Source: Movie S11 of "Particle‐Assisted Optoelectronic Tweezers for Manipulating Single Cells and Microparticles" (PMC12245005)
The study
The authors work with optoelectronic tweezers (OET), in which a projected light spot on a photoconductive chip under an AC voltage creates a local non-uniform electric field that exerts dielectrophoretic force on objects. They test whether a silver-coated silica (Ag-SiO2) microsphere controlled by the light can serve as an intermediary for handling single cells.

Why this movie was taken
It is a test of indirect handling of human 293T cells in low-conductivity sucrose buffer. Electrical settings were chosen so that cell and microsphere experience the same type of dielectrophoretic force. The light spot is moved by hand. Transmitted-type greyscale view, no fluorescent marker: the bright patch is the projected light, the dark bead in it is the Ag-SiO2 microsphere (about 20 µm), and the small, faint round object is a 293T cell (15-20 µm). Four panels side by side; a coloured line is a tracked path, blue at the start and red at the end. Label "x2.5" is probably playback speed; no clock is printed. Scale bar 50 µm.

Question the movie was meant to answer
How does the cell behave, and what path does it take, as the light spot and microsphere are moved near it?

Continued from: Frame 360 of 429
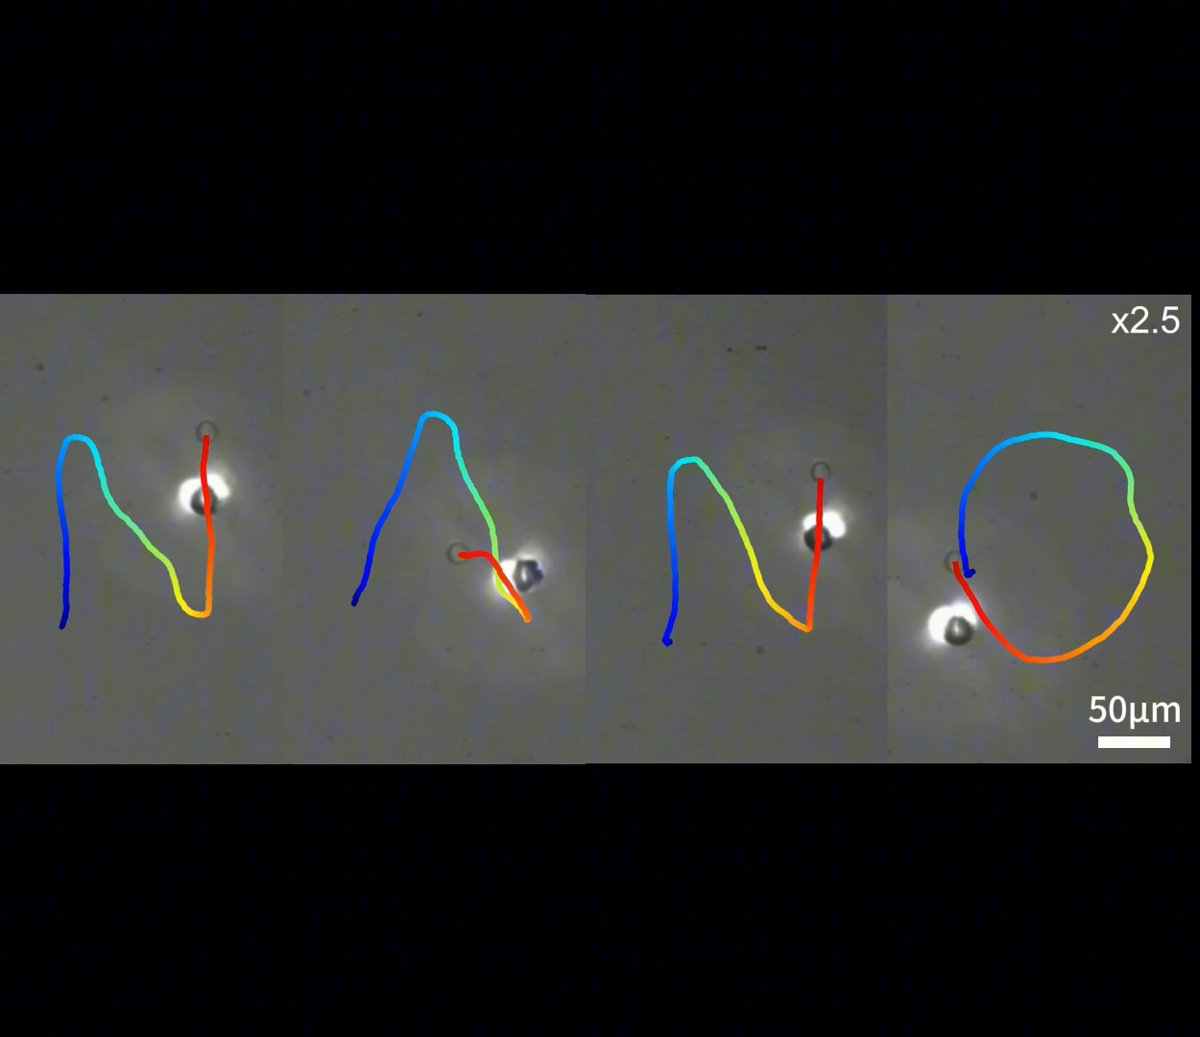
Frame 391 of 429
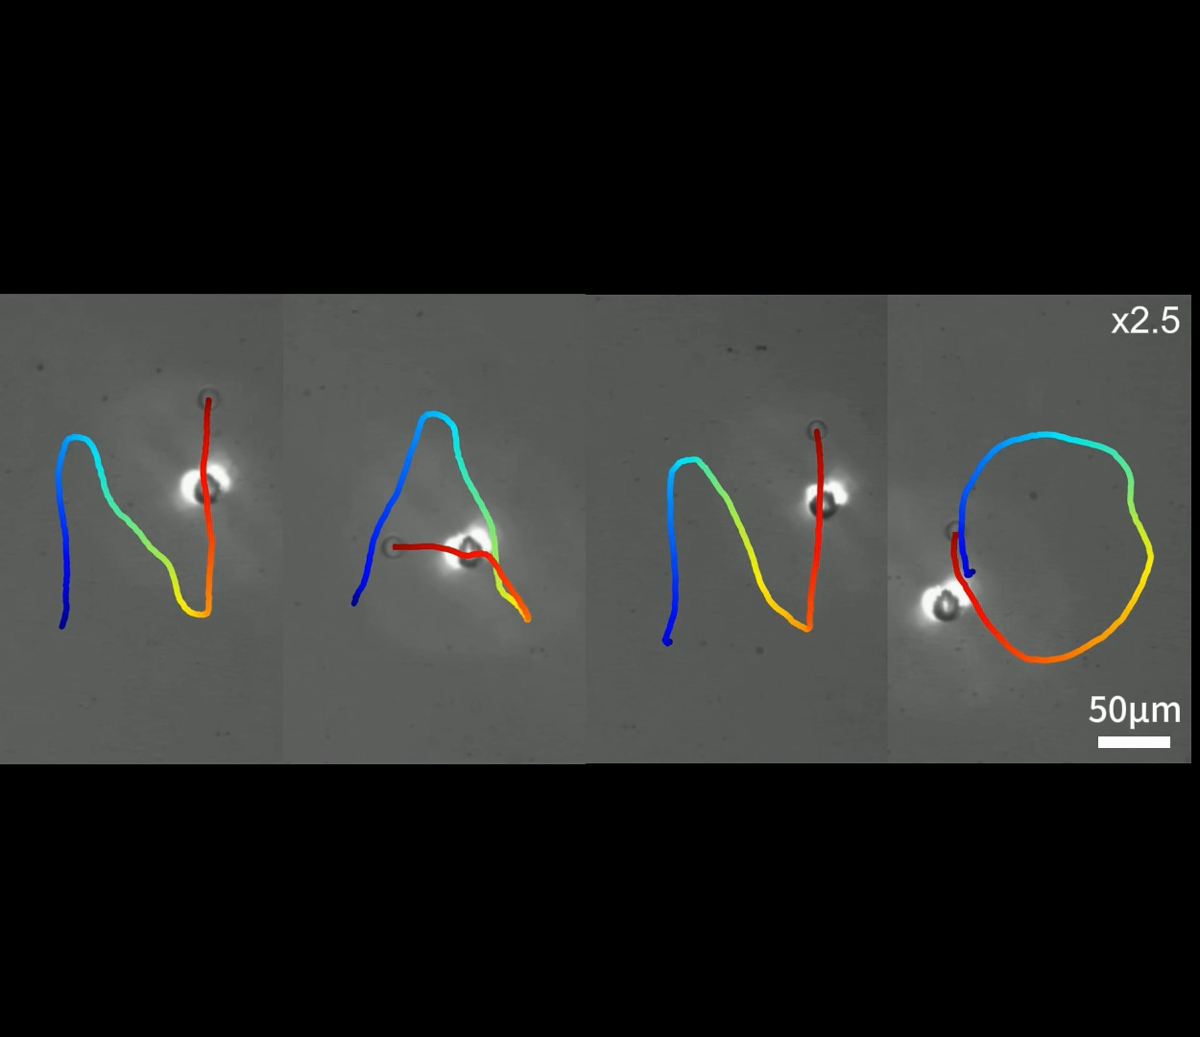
The operator finishes drawing with the cells: the four paths now read N-A-N-O, showing that passive cells can be written along chosen courses without contact. The second cell travels about 45 µm to complete the crossbar of its A, straightening as its bead is drawn in directly behind it, with a final gap near 54 µm. The fourth passes its tracked start and runs beside its own earliest path, closing the loop.

The first cell shows the push relaxing. Its bead advances only about 7 µm and then parks, while the cell retreats about 22 µm and slows, widening the gap from about 48 to 63 µm. With negligible inertia, it must be following a force that fades over this range, as expected for dipole repulsion, though radial flow remains possible. The third retreats about 28 µm. It and the fourth slow to a halt at gaps of only 53–54 µm, sooner than the first, so bead distance alone does not set the final speeds.

Three panels become still together while the second cell is still travelling, and then it stops too. Finished clips are most likely being held, so that stillness does not show zero force. The cells stay round.

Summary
Detached 293T cells are carried here as passive bodies, moved by electrical force or flow against viscous drag. Light draws the silver-coated bead along, and each cell retreats from the light–bead pair. The opening title gives 10 V peak to peak at 250 kHz. No clock is printed, so times are frame numbers.

At frame 91 the cells lie free, about 50–75 µm from their beads. By 117 they are retreating, and from about 134 to 176 they are herded ahead at gaps near 45–56 µm, where push and drag probably balance. From 191 to 253 the beads are moved to new flanks and the cells turn back. Around 284–307, wide bead sweeps at roughly 58–75 µm barely move the first two cells. Closer approach restarts them by 325–338. By 391 the four tracks read N-A-N-O, and centre-to-centre gaps stay above about 42 µm, so cell and bead never touch. Probably, the field polarises cell interior and metal shell alike, and the two like-oriented dipoles, side by side, repel.

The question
The movie clearly answers how the cell behaves: it moves away from the approaching light and bead, and its path is set mainly by the side on which they sit and how near they are. Frame 176 shows pushing, 191–253 turning, 284–325 stalling and restarting with distance, and 391 the finished letters. The cell does not copy the bead: at 253 the fourth cell veers opposite to its bead's sideways motion.

The mechanism is partly answered. Where bead and light lie in different directions, cell headings differ from the bead-to-cell line by about 4° (median) and from the light's line by about 8°, favouring bead-centred repulsion, but not always (325, 338). This movie has no light-only control, but the authors' companion movie at the same voltage and frequency does: bare light draws a 293T cell in, and light with a bead repels it. Negative dielectrophoresis of the cell is therefore unlikely, while some flow remains possible.

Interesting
First, the push fades over a narrow range: cells retreat at about 2 µm per frame near 50 µm from the bead, 0.7 near 60 and 0.4 near 70. In theory, repulsion between a metal particle's dipole and its image falls as the inverse fourth power of distance, electroosmotic flow around the particle falls only as the inverse square, and that flow vanishes at high frequency (PMC9866174). The steep fall leans toward dipoles. I am fairly sure of the fading, less of its cause. Tracer particles around a parked bead would test it.

Second, bead distance is not everything. At gaps of 53–58 µm, cells are pushed faster, often two to four times, when the light lies on the cell-facing side of the bead. The third cell's stall from about 178 begins as the light crosses to the far side, before the light slips off, and stranding the bead changes little. Perhaps light nearer the cell polarises the cell itself more, or drives flow. I am unsure, because the operator also leads with the light when pushing; moving the light around a fixed gap would separate these.

Third, the cells stay round, without visible blebs, and still respond late in the movie. In another companion movie, at 50 kHz, a 293T cell drawn directly into the light swells and fades, labelled lysis; keeping cells away from the lit spot may be the benefit of using a bead. The settings differ, so this is not a clean comparison, and roundness is weak evidence of health. Propidium iodide during handling, then regrowth, would test viability.

